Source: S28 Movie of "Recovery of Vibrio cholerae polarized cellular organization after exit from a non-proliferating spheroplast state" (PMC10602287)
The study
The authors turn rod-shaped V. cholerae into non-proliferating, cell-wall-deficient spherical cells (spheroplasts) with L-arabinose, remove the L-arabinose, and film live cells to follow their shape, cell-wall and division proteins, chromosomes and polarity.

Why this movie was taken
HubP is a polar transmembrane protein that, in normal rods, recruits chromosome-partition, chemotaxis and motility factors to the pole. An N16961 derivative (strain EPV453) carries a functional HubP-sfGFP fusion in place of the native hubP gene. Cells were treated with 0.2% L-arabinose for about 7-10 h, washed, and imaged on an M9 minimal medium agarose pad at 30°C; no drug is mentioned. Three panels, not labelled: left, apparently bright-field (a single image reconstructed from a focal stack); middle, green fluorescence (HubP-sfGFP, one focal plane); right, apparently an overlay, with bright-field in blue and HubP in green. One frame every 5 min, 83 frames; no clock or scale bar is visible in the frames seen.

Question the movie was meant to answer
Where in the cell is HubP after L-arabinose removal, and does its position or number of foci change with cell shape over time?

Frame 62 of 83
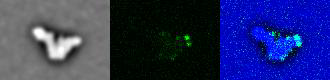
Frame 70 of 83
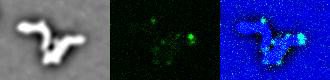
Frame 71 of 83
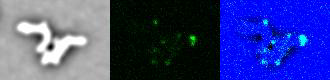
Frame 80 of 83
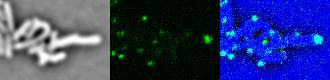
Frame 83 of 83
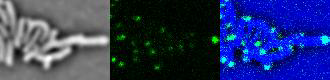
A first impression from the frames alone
A shoulder HubP focus is left behind on the flank while the arm elongates, acting as a possible natural wall fiducial. Seen: a weak third focus appears on the arm's shoulder by about frames 59-62 and recurs on the same side through frames 70-73. A spot that could be the same one is still visible at frames 80 and 83, by then on what looks like a straight flank. By eye on the contact sheets, its distance from the tip cluster increases steadily and roughly doubles between frames 62 and 83. Inference: the tip cluster and shoulder focus behave as two marks fixed in the envelope, with new envelope inserted between them. If this is one continuous focus, HubP outlasts the corner where it formed, so curvature is not needed to hold it; an inert wall patch bound through the LysM domain could. Known: HubP can reach mid-cell late in division, so the late spot could instead be a new assembly at a future division site.

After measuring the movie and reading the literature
Pole-marker spot stays put as cell arm elongates
In one recovering round cholera bacterium, a faint spot of the pole marker HubP stays on the side of a growing arm for almost two hours while the tip moves away from it, but the spot still sits on a small bump, so the movie does not show that HubP can do without a curved surface.

What cannot be tested comes first: with one cell, one HubP movie and no wall or division label, the cause of this behaviour stays open. What can be tested is whether the spot persists, and it does.

When this spheroplast regrows into a branched cell, its two original HubP spots end up at the tip of the right-hand arm. A weaker third spot sits on the arm's shoulder. A local tracker finds it in 24 of 24 frames from 60 to 83, and its distance from the tip cluster rises from 8.9 to 23.3 px, doubling in about 77 min. Tracking backward from the last frame retraces the same path within 0.2 px. Of 216 on-cell starting points, only five yield a complete track, and all five converge on this spot. Off-cell false detections are at most 4%. Against this, the rise is not strictly monotonic, two frames are only just above threshold, and six frames have a second peak nearby.

The simplest reading is a patch roughly fixed in the envelope while the envelope lengthens between it and the tip. Three other flank spots, incompletely tracked, separate from the tip at similar relative rates. That does not require the wall under the spot to be inert. Lateral chemoreceptor clusters in E. coli behave this way (PMC6202326), so the kind of behaviour is known; the HubP example is what is added.

The stronger claim fails. The flank is not featureless: the arm is about 2 px wider beside the spot in frames 80-83, and the outline there stays convex by 18-30 degrees. Curvature may therefore still hold HubP. Two measurements point the other way: the outline was nearly flat at frames 60-64, and the bulge trails the spot by 1-4 px. Resolution is too low to decide. One cell without HubP still branches and bends (source text).

A future division site is less likely but not excluded. In normal rods HubP reaches that site very late; here the spot is present 115 minutes before the end, at a widening. A faint opposite signal in frames 82-83 is below threshold.

The source paper's Fig 6B shows the spot, while its text describes only the static original foci and HubP at new poles. Some printed times disagree with the movie: the '245 min' panel looks like frame 70-71.

Wall labelling, FtsZ in the same cell, HubP lacking LysM and replicate movies would separate the readings.

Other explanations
(a) Curvature-held focus or stalled branch/nascent pole, about 45%, overlapping with the best explanation. For: convex bulge at f70-83; paper reports HubP at all new branch poles. Against: flat outline at f60-64; bulge-spot offset 1-4 px. Missing test: shape at higher resolution.
(b) Future division site, about 15%. For: faint opposite-flank signal at f82-83 (SNR 4.5-5.7, below threshold) near the same axial position. In Fig 3A FtsZ does mark sites on an elongating recovering cell. Against: spot present 115 min before the end, and the arm there is wider, not constricted; native HubP-sfGFP in rods was seen only at poles in snapshots and joins the divisome very late (PMC5353653). FtsZ is absent from this strain and the movie ends first, so not excluded.
(c) Early spot replaced by another nearby, about 10%. For: 5-min sampling, weak f79 and f83, second peak within 6 px in 6 of 24 frames. Against: identical backward track, no gap. Replacement in place within 5 min cannot be excluded without photobleaching.
(d) Noise, compression or display artefact, <3%. Halos around the tip and a gain change near f73-74 exist; nulls are low.
(e) Slow sliding along the membrane, about 10%: the 1-4 px drift of spot versus bump permits a little.

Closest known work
Nearest: PMC6202326 (opened). E. coli lateral chemoreceptor clusters are static relative to the local wall, move as a fixed point on a stretching rod, and drift away when slightly off the pole. Same kinematics; what is left as new is only one HubP example on a branch of a recovering V. cholerae spheroplast.
PMC5353653 (opened): same fusion in rods, polar in snapshots, very late divisome recruitment, recognition of a division-specific wall or protein feature suggested; no persistent flank focus in the passages read.
PMC8789113 (opened): LysM necessary and sufficient for polar targeting.
PMC12918733 (opened): FimV binds peptidoglycan non-specifically; wall interaction proposed to stabilise polar anchoring.
PMC5285504 (opened): FimV needed to place pilus proteins, studied at future division sites; supports the division-site rival.
PMC5090175 (opened): lateral chemotaxis arrays in V. parahaemolyticus swarmers.
PMC10602287 (source, opened).

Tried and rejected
Left-elbow, cleft and lower-flank tracks: partial only; left elbow lost at f80 when that part shifts. Bottom-corner track (15/19 frames) jumped between spots; its 150-min doubling time goes against uniform stretching at face value but is discarded as a tracking failure. Opposite-flank ring test: f60-69 confounded by haze and other foci, f81-83 sub-threshold, inconclusive. 'Straight flank' claim rejected by outline and width. S19 FtsZ: different cell, dim late, cannot be mapped onto this arm. S27 delta-hubP: 1 cell branches and bends without HubP, so HubP is not required for such shapes. First tracker script crashed and was rewritten.

